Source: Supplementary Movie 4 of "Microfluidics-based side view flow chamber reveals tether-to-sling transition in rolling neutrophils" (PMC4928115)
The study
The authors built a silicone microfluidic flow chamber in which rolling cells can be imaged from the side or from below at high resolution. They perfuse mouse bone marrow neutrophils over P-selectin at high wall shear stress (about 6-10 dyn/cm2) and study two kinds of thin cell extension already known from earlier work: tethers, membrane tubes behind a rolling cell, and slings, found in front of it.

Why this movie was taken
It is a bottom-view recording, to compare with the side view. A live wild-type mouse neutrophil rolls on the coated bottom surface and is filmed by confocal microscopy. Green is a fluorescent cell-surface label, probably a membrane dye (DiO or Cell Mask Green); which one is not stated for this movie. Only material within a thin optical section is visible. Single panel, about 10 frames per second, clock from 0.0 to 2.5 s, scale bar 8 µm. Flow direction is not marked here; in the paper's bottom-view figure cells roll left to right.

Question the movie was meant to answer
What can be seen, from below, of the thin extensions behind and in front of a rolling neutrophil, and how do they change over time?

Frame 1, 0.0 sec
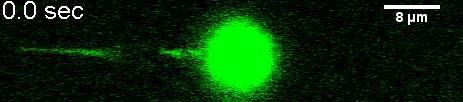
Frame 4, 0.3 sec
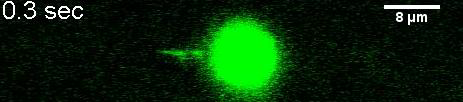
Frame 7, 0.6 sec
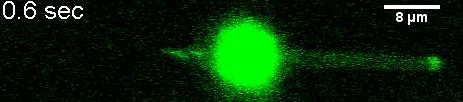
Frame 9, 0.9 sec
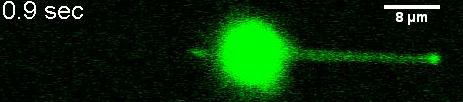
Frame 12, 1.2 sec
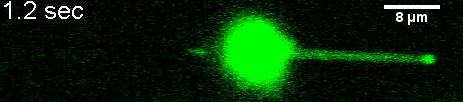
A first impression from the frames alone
Tether and sling lengths constrain where the root was or how the membrane swung. Seen: tether membrane reaches about 27 µm behind the cell edge and the sling about 23 µm beyond the front. The notes say these lengths fit. Inference: a tether rooted at the rear edge would spend at least a cell diameter crossing to the front, so far less than 23 µm should project. The conversion therefore needs a root beneath or on the flank, a root that slid forward, extra membrane drawn out by flow during the swing, or a different source for the sling.

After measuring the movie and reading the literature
Tether-sling lengths suggest a hidden, non-rim root
The membrane thread ahead of a rolling neutrophil looks too long to be the swung-round rear thread if that thread starts at the cell's rear rim, but a start somewhere on the hidden upper surface fits, and length alone cannot say where.

A neutrophil rolling under flow trails membrane tethers stuck to the floor. When one lets go it can flip to the front and become a sling. The first reader noticed that the front strand here is nearly as long as the rear one, although it should lose at least a cell diameter in crossing.

The decisive tests cannot be run: the root is hidden by the saturated cell, and no membrane was marked. One indirect test also came out against my first reading, which placed the root just behind the top. In the side-view movie the sling's exit point moved down the front of the cell at about two thirds of the nominal roll. Taken at face value, the root was at or ahead of 58 degrees from the front before release; a root behind the top misses by 44-60 degrees. That roll is inferred from translation, so the test is weak, but it is not favourable.

What is seen is firm. In frame 1 the tether tip lies 25.4 µm behind the blurred cell edge. In frame 2 the strand is free and its tip has moved about 12 µm. Nothing long shows in frames 3 and 4, and in frame 5 a sling reaches 23.9 µm beyond the front.

In 2 of 2 transitions measured, a rear-edge root with constant length predicts too short a sling: about 14 µm against 23.5 here, and 15.3 against 20.7 in side view. So the reader is right that a rear-rim root does not fit. A root on the upper surface does, because part of the tether is hidden by the cell. At constant length both events give roughly 100-130 degrees from the front. But if the strand shortened by a fifth, the main movie gives 60-90 degrees, and if it grew by 16%, 128-160 degrees. Slings do change length: this one shrank from 23.9 to 15.9 µm, while the side-view one grew from 20.7 to 24.1 µm. Length therefore does not locate the root. Side views and one arrested cell in 3D do show tethers climbing to the upper rear, against a root underneath.

A forward-sliding root or added membrane is allowed but not required.

Most of this is in the source paper. It plots 28 pairs, of which 11 slings match or exceed their tether by my reading, states that necks are hidden, and that necks rotate with the cell. A review describes tethers rotating into slings. What is left as new is the explicit budget, from two events, and it does not settle the mechanism.

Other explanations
1. Rear-edge root plus extra membrane drawn out by flow (about 12%). For: Movie 3's sling grew from 20.7 to 24.1 µm in about 1.2 s; 16% growth moves the main-movie root back to 144 degrees. Against: a full rear-rim root needs more than that, and the main-movie sling shortened.
2. Root slid forward during the swing (about 7%). For: Movie 3's sling exits 15 degrees above the front equator one frame after the tether entered at the upper rear, and later exit angles follow roll at about two thirds of the nominal rate. Against: a hidden root already on the front half, with shortening, gives the same; no frame shows sliding.
3. Root beneath the cell (about 1%). Against: tethers rise to the upper rear.
4. Sling from another tether or a separate extension (about 5%). For: frames 3-4 are blind. Against: the one long visible tether vanishes just before a sling of matching length appears.
5. Measurement artefact: edge and tip choices shift lengths 1-2 µm, less than the 9 µm (main) and 5 µm (Movie 3) mismatches.

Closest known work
PMC4928115 (source, opened): the nearest. Same transitions, paired lengths, hidden necks and rotating necks. Left as new: only the explicit length budget and the roll test, which disagree on where the root is.
PMC8230032 (opened, passages on slings and retraction): review; long detached tethers do not retract quickly and rotate with the cell into slings. No root-position budget in those passages.
PMC4474963, PMC5349612, PMC8280113 (abstracts only): simulated tethering of neutrophils with pseudopods, rotation tracking of rolling cells, leukemic cell rolling; none describes this geometry in the abstract.

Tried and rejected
My first version placed the root just behind the top. Withdrawn: it holds only at constant length and fails the Movie 3 roll test by 44-60 degrees.
Rear-rim root at constant length: no model draw reached the seen sling in the main movie.
Tether lying flat for up to 14 µm changes the root angle by only about 6 degrees; a shorter side path by about 10.
Automatic tracing failed in Movie 3 frames 9, 12 and 13, and local slopes were noisy, so the extrapolated passing distance ranges 1.4-3.8 µm.
Frames 3-4 give no path for the swing.
Cannot be run here: direct view of the root, or marking one tether's membrane.

